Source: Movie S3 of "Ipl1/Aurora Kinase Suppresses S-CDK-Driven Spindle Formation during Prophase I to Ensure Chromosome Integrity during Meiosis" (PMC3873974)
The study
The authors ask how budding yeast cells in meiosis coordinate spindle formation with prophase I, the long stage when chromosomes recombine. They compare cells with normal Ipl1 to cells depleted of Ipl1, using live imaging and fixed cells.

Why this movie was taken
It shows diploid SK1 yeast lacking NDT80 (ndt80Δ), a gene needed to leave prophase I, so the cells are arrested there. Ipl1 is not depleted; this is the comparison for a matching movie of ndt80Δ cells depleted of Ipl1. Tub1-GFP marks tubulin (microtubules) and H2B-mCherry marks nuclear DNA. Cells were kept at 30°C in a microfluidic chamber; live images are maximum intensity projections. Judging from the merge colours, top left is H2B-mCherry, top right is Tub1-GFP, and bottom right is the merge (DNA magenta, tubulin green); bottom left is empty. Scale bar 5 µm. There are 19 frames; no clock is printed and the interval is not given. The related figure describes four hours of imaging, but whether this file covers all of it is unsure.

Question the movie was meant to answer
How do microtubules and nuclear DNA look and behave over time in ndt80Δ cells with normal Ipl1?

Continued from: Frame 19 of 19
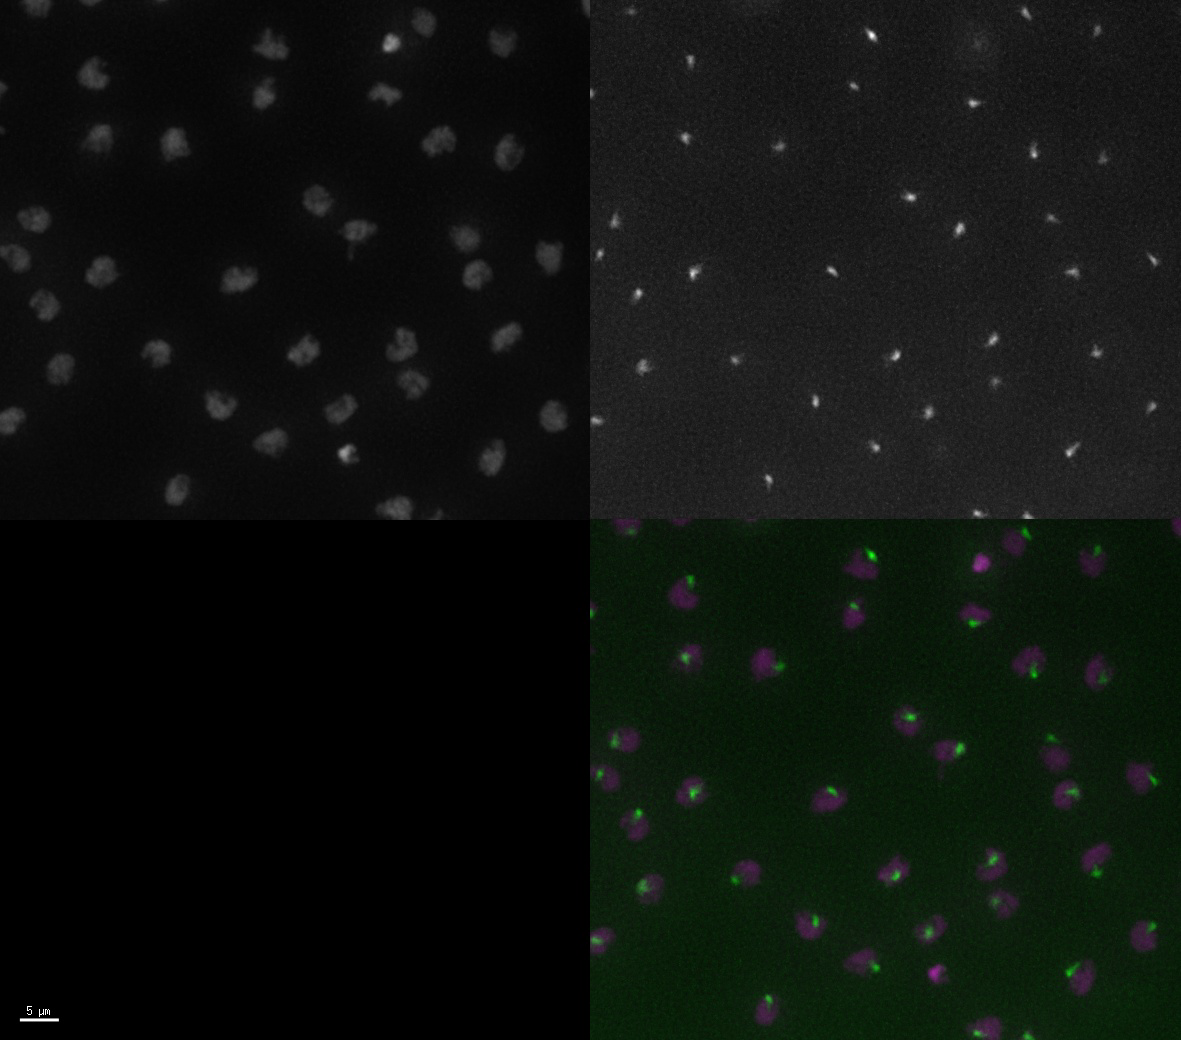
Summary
Without NDT80, these cells stay in prophase I. In other work, duplicated spindle poles stay linked for hours at this stage (PMC5487077), and Ndt80 then induces the M-phase cyclins and Cdc5 needed to separate them. From frame 1 to frame 19, each traceable living cell keeps one main H2B-mCherry mass and one compact Tub1-GFP focus, presumably at unseparated poles embedded in the nuclear envelope. Short microtubule arms splay and retract throughout. One focus becomes a 2.4 µm bar at frame 10, opens into a V at frame 11, lies as a 2.6 µm line across its DNA at frame 12 and shortens by frame 13; later bright or elongated foci are equally temporary.

The nuclei also stay mobile. Foci change sides of the DNA almost at random between frames, probably as nuclei roll. Chromatin protrudes and recoils, probably because telomeres are pulled through the envelope by actin. One nucleus has a small separate H2B piece at frames 4 and 6, and others extend tails at frames 12 and 19.

One cell already looks dead at frame 1. Two more apparently die, at frames 5–6 and 12–13, without forming a spindle. The frame interval is unknown, so rates cannot be given.

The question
With normal Ipl1, microtubules form a single dynamic focus beside or over a continually reshaping nucleus, and no lasting bipolar spindle appears. The movie answers this clearly as a description: frames 1, 7, 16 and 19 show the same arrangement, and frames 10–13 show that an elongated focus is temporary.

It answers only partly at finer scale. Projection cannot resolve adjacent poles, exclude a very short spindle or distinguish nuclear from cytoplasmic microtubules, and events between frames could be missed. Total duration is unknown. This movie also cannot by itself show that Ipl1 causes this state. In the matching depletion movie many cells carry spindle-like rods, often 4–5 µm long, from its first frame, whereas almost no focus here exceeds 2.4 µm; so Ipl1 probably restrains spindle formation in this arrest.

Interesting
1. Chromatin is extruded in all directions relative to the microtubule focus. At frame 12 a tail points directly away from it, and at frame 19 another lies more than a right angle from it, which argues against pulling by those microtubules; but other protrusions, as at frame 5, emerge beside the focus. That does not rule out actin, because in other work actin cables tend to form near the spindle pole body (PMC2533701). Actin-driven telomere pulling is likely but unproven. Test: label a telomere and actin, add latrunculin or nocodazole, and image every second, or delete NDJ1 or CSM4.

2. Some nuclei contain H2B-poor areas, such as the ring-like nucleus at frame 7, and one focus lies just clear of its DNA at frame 19. These areas could be nucleolus or gaps between pachytene chromosomes, and the detached focus could sit on envelope without chromatin beneath it. Confidence is low in projection. Test: add nucleolar, nuclear envelope and spindle pole markers, and image in three dimensions.

3. Chromatin collapses before the Tub1-GFP focus is lost in the cell that dies at frames 12–13; its H2B signal nearly doubles at the collapse, then falls by more than half by frame 19. The two nuclei that die during the movie were the brightest of the living ones at the start, and both were small and smooth, so a compact nucleus may foretell death. Regulated death or simple loss of viability could explain this. I am fairly sure of the order in that one cell, not of its cause, and two cells are too few to prove the link. Test: image more deaths with a membrane-integrity dye and a vacuole marker, with and without reduced illumination.

